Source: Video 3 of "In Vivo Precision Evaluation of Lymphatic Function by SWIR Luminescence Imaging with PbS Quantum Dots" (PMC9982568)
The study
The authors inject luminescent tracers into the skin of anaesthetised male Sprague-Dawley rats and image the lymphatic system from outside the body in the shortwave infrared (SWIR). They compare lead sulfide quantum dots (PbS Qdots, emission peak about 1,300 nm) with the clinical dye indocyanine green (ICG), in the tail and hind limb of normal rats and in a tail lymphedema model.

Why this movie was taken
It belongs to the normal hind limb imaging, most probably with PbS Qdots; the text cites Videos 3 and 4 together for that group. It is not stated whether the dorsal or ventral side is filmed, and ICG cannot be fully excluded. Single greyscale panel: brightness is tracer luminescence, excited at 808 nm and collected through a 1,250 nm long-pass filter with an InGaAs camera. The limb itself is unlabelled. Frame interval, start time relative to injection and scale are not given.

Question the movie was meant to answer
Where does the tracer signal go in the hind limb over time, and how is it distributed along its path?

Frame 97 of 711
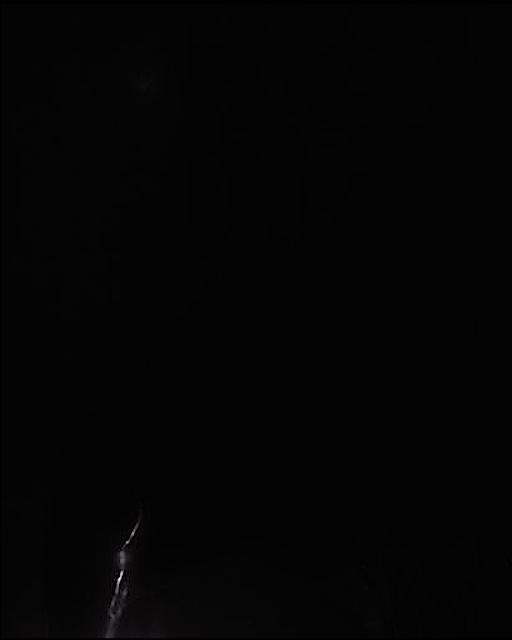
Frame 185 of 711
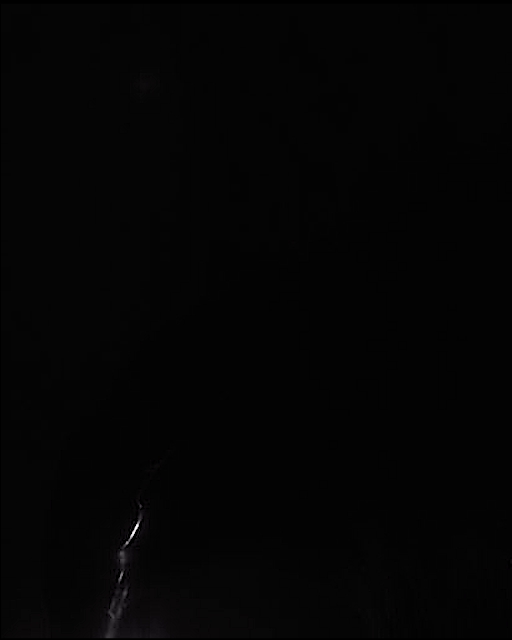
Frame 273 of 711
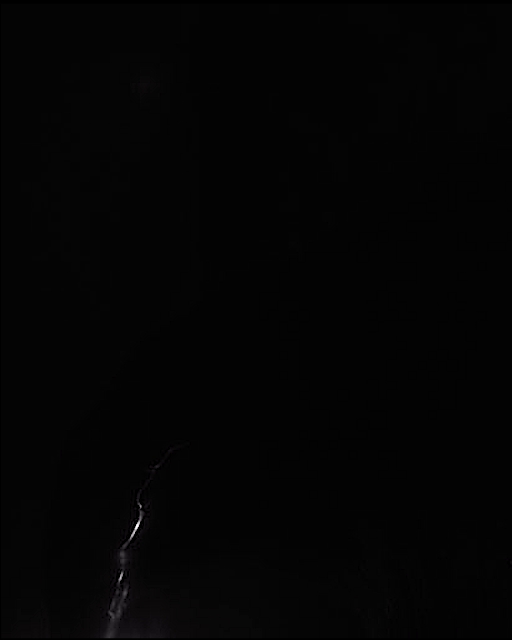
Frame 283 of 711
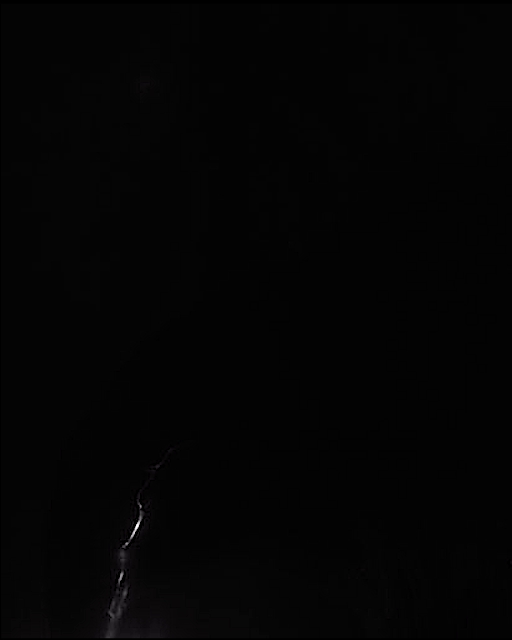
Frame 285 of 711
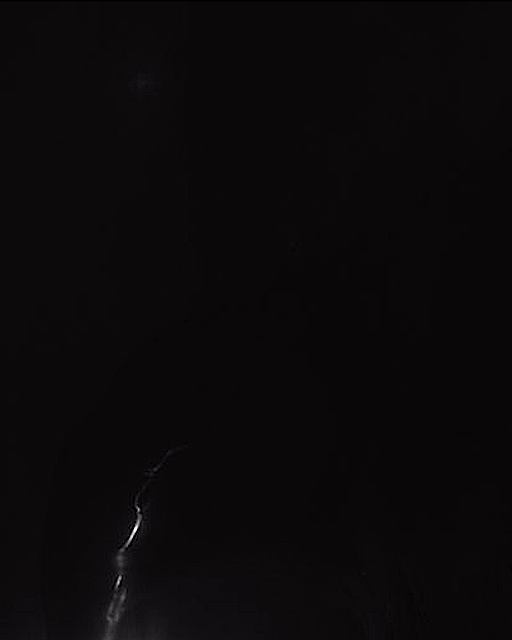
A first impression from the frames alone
Two segments of one collector keep different and separately changing stroke rates. Seen, as logged in the notes: the swelling ejects packets about every 10 frames early on, every 16-20 by frames 97-185, every 20-30 by frame 273, and only at about 505, 561 and 641 late. The outer thread empties at about 483, 529, 569, 611, 655 and 699, a nearly regular 40-46 frames. Known: lymphangion contraction rate rises with stretch and load, and each segment can have its own pacemaker. Inference: the swelling slows as the injection load passes, while the outer thread has settled near its own basal rate. The steady outer rhythm argues against a playback change as the cause of the late difference. The early rates cross the break at frames 283-285, so they are less secure, and weaker contrast in the fading swelling could hide strokes.

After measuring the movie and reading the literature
One lymph vessel, two pumping rhythms
In one filmed lymph vessel of one rat's leg, a stretch near the ankle pumped fast when tracer arrived and then slowed several-fold, while a stretch further up kept a nearly steady beat, with no sign that one drove the other.

What is untested comes first: pressure, vessel diameter and frame interval are unknown, and this is one vessel in one rat. None of the three other movies could repeat it.

A collecting lymphatic is a chain of small pumps. The first reader proposed that two links of this chain keep different, separately changing rates. The strokes are real. On a kymograph, a blurred stretch near the ankle empties its lower half, flashes in its upper half and fills the neck above. Twenty-one such strokes run from about 10-14 frames apart to 44-80 (rho 0.85). Eight of eight choices of region and filter agree. Further up, nine strokes of the outer thread stay 40-56 frames apart. The two trends differ (p = 0.006). Slowing is significant within the first part alone (p = 0.0016) but not within the second alone (p = 0.09).

Fading is unlikely to hide late strokes. Copies of mid-movie strokes placed in late windows were found 833 of 833 times at full size and 740 of 839 at 60% size, but only a third of the time at 40%; the earliest stroke shape was mostly missed at 60%.

Two corrections narrow the claim. Late mean intervals are nearly equal (49 and 46), so the stretches differ in trend and regularity. And the outer thread is too dim to score early.

The outer strokes are not timed by the swelling (p = 0.94). They do fall nearer to bouts of the kink segment than chance (p = 0.02, or 0.07 with all kink strokes), so full independence of segments is not claimed.

The best reading is separate local rhythms in swelling and outer stretches. That the swelling slows because injection filling falls is only an inference. It fits the arrival-phase speed-up in rat tail and pressure-dependent rate in mouse vessels. Against it, entry-stretch brightness rises as intervals lengthen after frame 140 (rho +0.81). Local cooling, anaesthesia or shear effects remain open.

The source paper shows static intensity profiles and names segmental contracting sections, without counting strokes. The nearest paper, PMC3744037, found the taper in one of two parallel tail vessels. Independent segments are known in principle, though mouse recordings show contractions spreading through the stretch viewed. What is left as new is the slowing in one stretch but not another of the same path, filmed together, once.

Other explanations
1. Strokes hidden by fading, about 12%: stroke size relative to local brightness stays 0.15-0.28 and injected strokes are recovered, but shrunken strokes (40%) are mostly missed, and the earliest stroke shape is missed at 60%.
2. Playback change at 284, about 8% as sole cause: slowing is significant in part 1 alone, stroke widths are similar on both sides, the neck fill after the 279 stroke continues across the break, and swelling and outer trends differ within part 2 (p = 0.006). The limb does shift 2-4 px and the display level changes there.
3. Anaesthesia, cooling or laser heating, about 20%: a uniform decline should slow the outer thread too, and it did not (rho -0.65, p = 0.08); a local effect is not excluded.
4. Shear/nitric-oxide inhibition or changed downstream pressure, about 20%: untestable here.
5. Weakly coupled rather than independent segments: supported for outer and kink (p = 0.02 and 0.07), not for outer and swelling (p = 0.94).
6. Motion or compression artefact, under 5% for the strokes: local, signed (down below, up above), repeated; lower-limb registration after frame 291 within 0.3 px at the frames printed.

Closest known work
NEAREST: PMC3744037 (opened, passages), rat tail, near-infrared: packet frequency peaks at tracer arrival and tapers to steady state in the dominant but not the second vessel. Same: speed-up after injection, then slowing, in one vessel but not another. Differs: two parallel vessels at one site. Left as new: the slowing in one stretch and not in another stretch of the same path, filmed together.
PMC7600536 (opened): mouse popliteal space-time maps; contractions spread through the whole segment viewed; multiple unentrained pacemakers with Cx45 loss. Differs: short segments (example about 2.9 mm), in vivo after 10 min of stabilisation.
PMC10692214 (opened, passages): model paper, citing Zawieja 1993 that adjacent lymphangions are not always coupled; the 1993 paper was not opened, and it is the main prior for uncoordinated segments.
PMC5147819 (opened, passages): model; segments can contract independently, with similar strokes and inconsistent pauses, as seen in vivo.
PMC12632312 (opened, passages): pressure changes rate about 10-fold ex vivo.
PMC13568506 and PMC11425400 (opened, passages): rat limb NIR/SWIR; no comparison of rates between segments in the passages read.

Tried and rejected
Repeat in Videos 1, 2 and 4: not testable. Strokes per minute: no time stamps. Early swelling against early outer rate: outer too dim. Swelling triggering outer strokes or kink bouts: no locking (p = 0.94 and 0.89). Fully independent segments: narrowed, because outer and kink are closer than chance (p = 0.02). Entry brightness as load: moves the wrong way after frame 140 (rho +0.81). My first report misadded the injected-stroke counts; corrected here to 833/833 and 740/839.

